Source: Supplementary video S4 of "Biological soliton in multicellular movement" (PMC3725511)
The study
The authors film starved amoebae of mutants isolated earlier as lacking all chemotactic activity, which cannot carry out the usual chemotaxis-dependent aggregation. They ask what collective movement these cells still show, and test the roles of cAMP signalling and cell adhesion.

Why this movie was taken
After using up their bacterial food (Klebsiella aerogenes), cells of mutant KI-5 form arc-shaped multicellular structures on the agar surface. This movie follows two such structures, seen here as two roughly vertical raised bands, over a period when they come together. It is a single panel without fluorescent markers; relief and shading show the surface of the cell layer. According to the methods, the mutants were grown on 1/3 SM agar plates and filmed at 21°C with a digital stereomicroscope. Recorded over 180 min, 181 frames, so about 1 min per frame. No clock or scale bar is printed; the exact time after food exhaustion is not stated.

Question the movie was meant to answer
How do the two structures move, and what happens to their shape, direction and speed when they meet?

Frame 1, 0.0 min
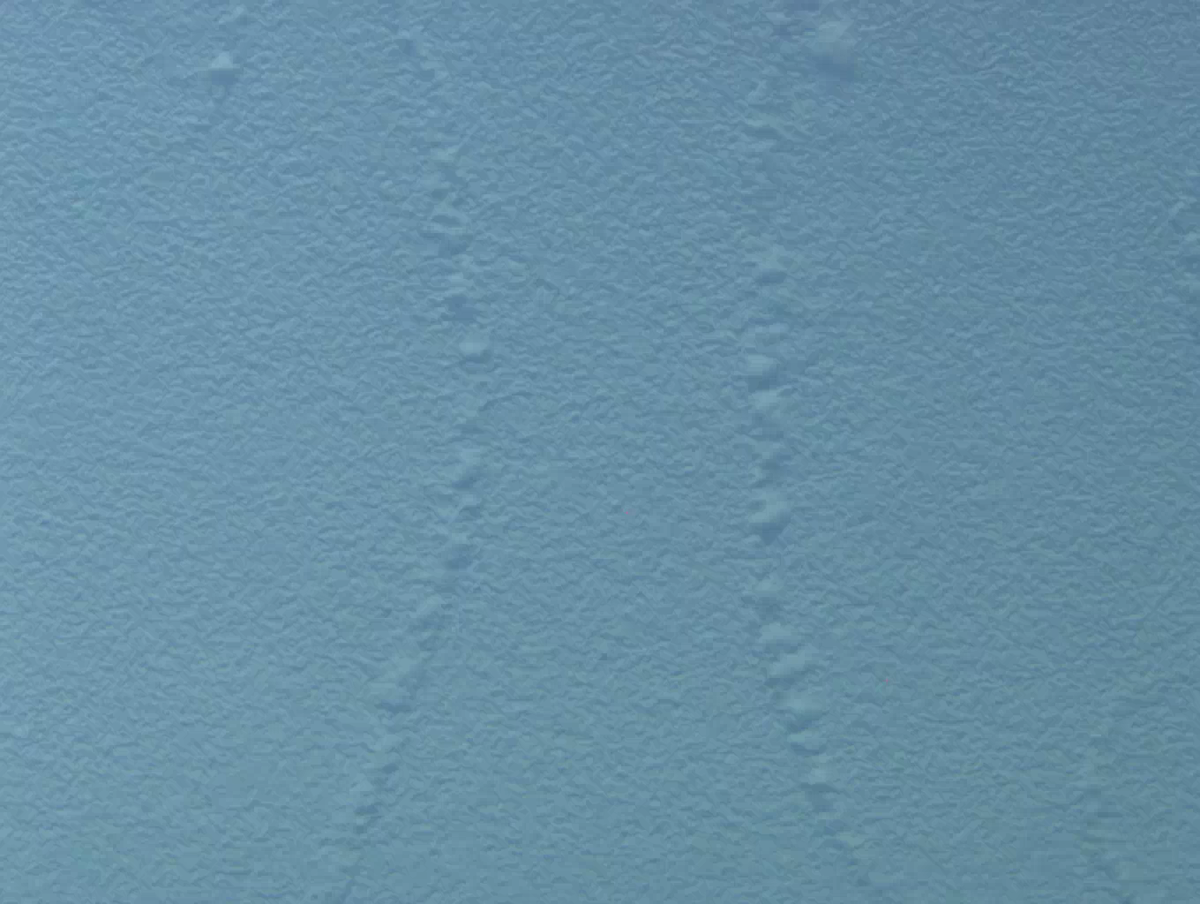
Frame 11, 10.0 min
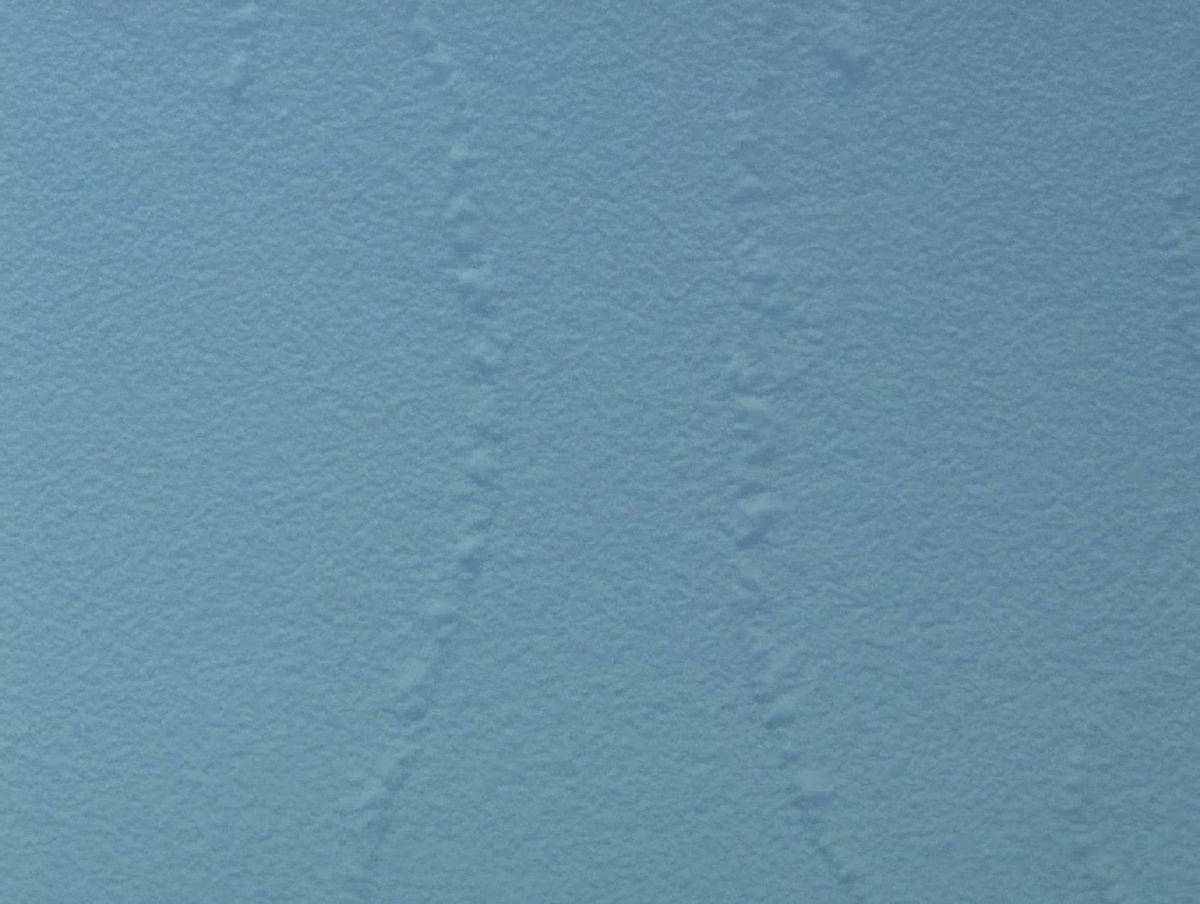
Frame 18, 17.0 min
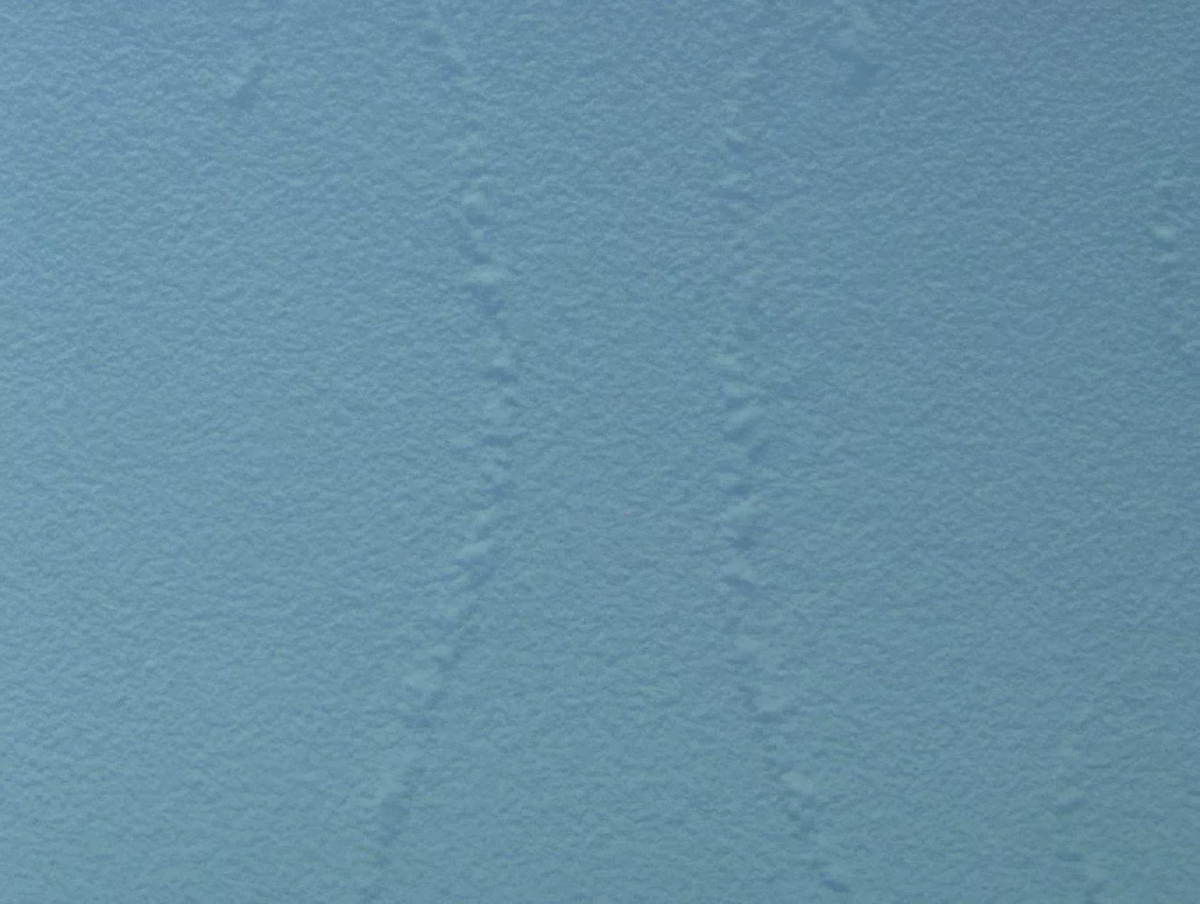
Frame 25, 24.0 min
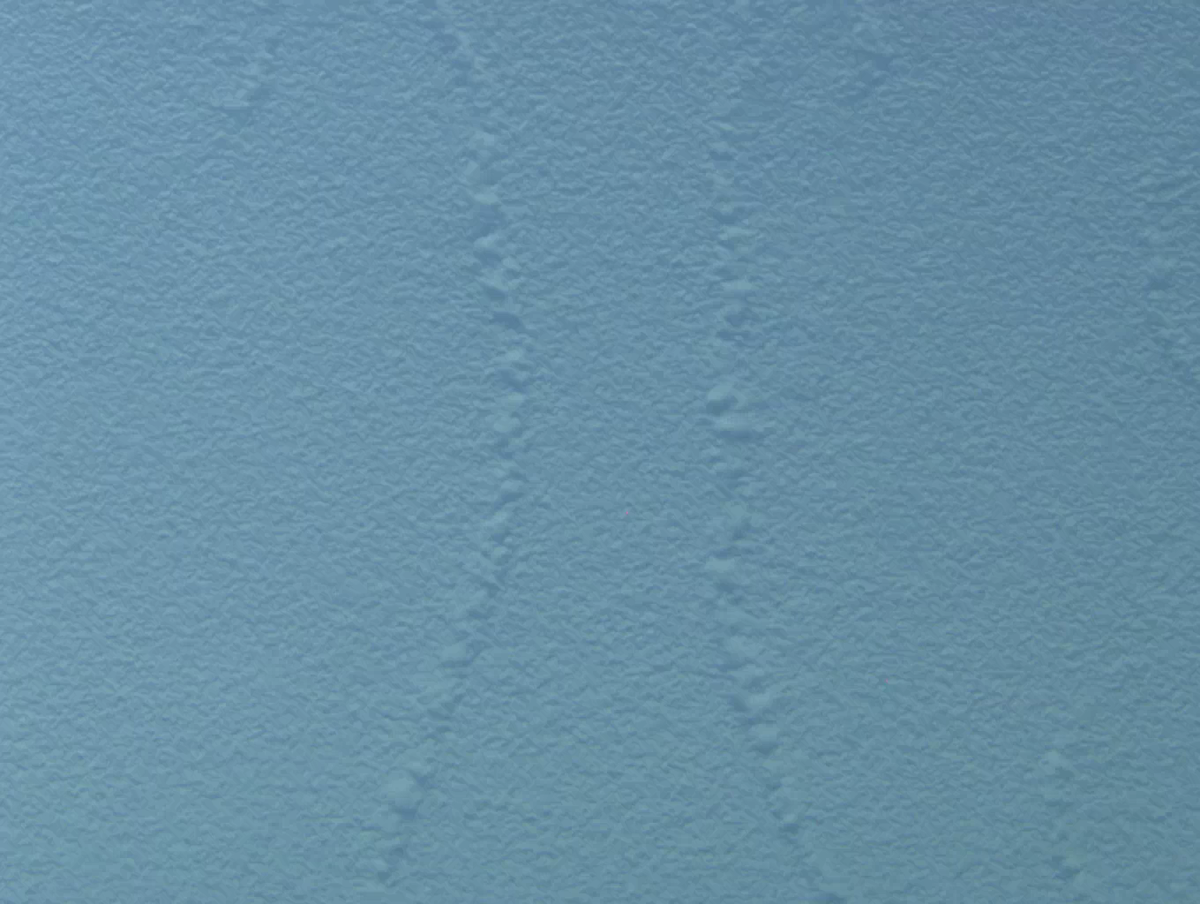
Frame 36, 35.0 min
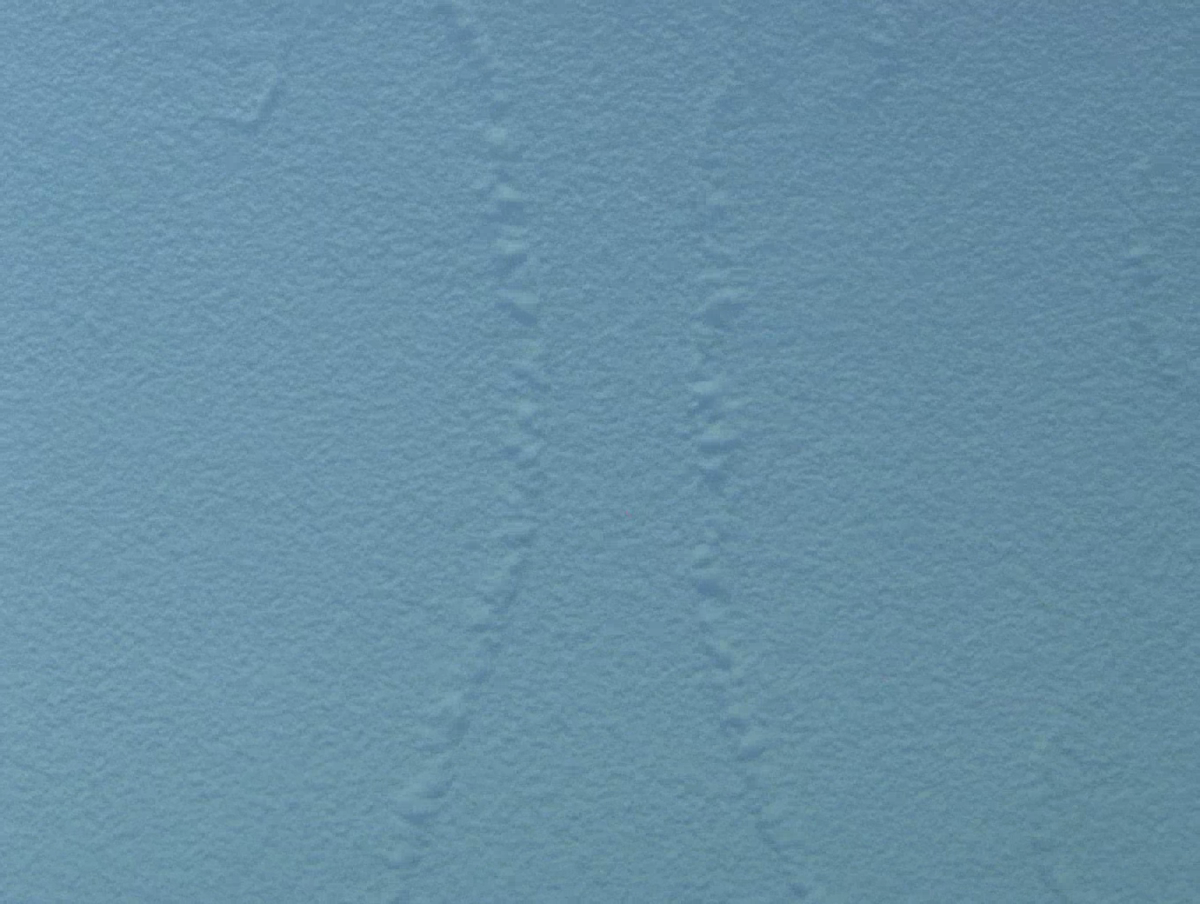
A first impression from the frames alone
A small front behind the right band travels the opposite way, as if it had already crossed that band before filming. Seen: a short lumpy piece lies close behind the top of the right band at the start. Over about 45 min it moves away from that band, on the same heading as the left band and at a roughly similar pace, while flattening until it is lost around 45-50 min. The notes say only that the bands behind the right one share its heading, so they miss this piece. Inference: traced back, its course and that of the right band meet shortly before the movie starts. It may be the far-side product of an earlier, smaller crossing. That would make crossing a repeated event in this field, and it could explain why the upper right band is patchy early on. It would also mean the right band kept or regained strong relief after one crossing. Alternatively, one group may have split into two fronts with opposite headings.

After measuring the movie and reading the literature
Small amoeba front moving away behind another
A short ridge of amoebae behind the right-hand band really does move the opposite way, and it may have crossed that band 20 to 30 minutes before filming, but the film cannot show this, and band crossing is already reported for these cells.

What happened before the first frame was not filmed, so the origin of this small front cannot be tested directly.

In this mutant, starved amoebae that cannot chemotax gather into raised ridges that sweep over the agar. The movie follows two ridges that meet. The first reader noticed a very short ridge behind the top of the right-hand one and suggested that it had already crossed it.

The short ridge is real and moves. It goes right at 1.25-1.49 px per frame in 3 of 3 row bands, a little slower than the left band, while the upper right band goes left at about 1.1. Drift is under one pixel, and its track scores above all 12 quiet-area searches. It is visible to about frame 55, marginally to 65. It does not flatten steadily: it lifts sharply at frames 36-45 before fading.

Traced back, it meets the upper right band 19, 20 and 31 frames before the film in three row bands. This is weaker evidence than it sounds: any two diverging fronts meet when traced back. In the one filmed crossing, the method recovered the meeting time within 10 frames in 6 of 12 row bands and within 20 in 10 of 12. Fronts leaving that crossing were lower in 24 of 24 comparisons and slower in 20 of 24, which resembles the short ridge and its neighbour. But two small fronts with no known crossing are equally slow.

A rival gained ground on checking. In the early-phase movie S2, fronts diverge from one place, and no incoming front was detected at 2 of 2 columns. The same search found the filmed S4 bands in 8 of 8 runs on narrow strips. Only 6-12 frames precede the S2 apex, so this is suggestive. I put an earlier crossing at 55%, a two-way split or expanding ring at 38%, and an unrelated small front at 7%.

One added claim fails: the band did not stay strong after a crossing. Its strong part lies outside the short ridge's rows, and its top fades. Its patchy top fits only partly, because the weakness extends further down.

The source paper reports that these structures pass through one another, with cells leaving both ways. Its Fig. 1c at 0 min shows the lump without comment. A later study of this mutant describes bands that start in random directions, cross and gradually align. What remains new is the track of one small front, a modest instance of known behaviour.

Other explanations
(a) Two-way split, or an expanding ring from one new or merged cluster, with no earlier crossing. About 38%. For: in S2 fronts diverge (-1.7/+2.0 and -1.8/+1.8 px/frame at two columns), and in 2 of 2 columns the incoming search is no better than elsewhere (1.62 against median 2.23; 2.18 against 2.19). The same search, with the same window lengths and 24-px strips, did find the filmed S4 incoming bands in 8 of 8 runs, so the negative has some power. Limits: only 12 and 6 frames precede the apex, the two columns are probably one event, S2 relief is fainter, and S2 is an earlier stage than S4 appears to be.
(b) Independent small front that arose nearby or entered from above the frame. About 7%. A separate short arc at upper left shows that such fronts exist.
(c) Stationary feature, shape change, drift or noise. Excluded.

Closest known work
Nearest: PMC3725511 (source, opened) reports crossing of these bands in this very movie, with cells leaving both ways; it does not describe this piece.
PMC7213982 (eLife 2020, opened, passages read): same mutant; bands start in random directions, appear to pass through each other, and gradually align, probably through collisions. Several crossings in one field are therefore expected.
PMC13710842 (Nat Commun 2026, opened, passages read): KI travelling bands as spiral arms; the passages returned do not describe band crossing.
Left as new: only the track of one small front, n=1.

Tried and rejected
Drift, stationary lump and noise: rejected. Slow speed as a mark of past crossing: non-specific. Common back-traced origin as proof of crossing: rejected, since diverging lines always meet, and timing is good only to about 20 frames. Weak upper right band as a mark of crossing: extends too far down. S2 stills at the apex: too noisy to show the birth. An earlier statement that back-tracing worked in three of four row bands is replaced by the 12-band count; some faint outgoing fits are unreliable (0.55, 2.45, -3.00 px/frame). Side measurement: the Fig. 1c bar, read by eye as about 55 of 396 panel pixels, gives about 6 µm/px and about 10 µm/min for the main bands, below the stated 20 µm/min; approximate, not pursued.

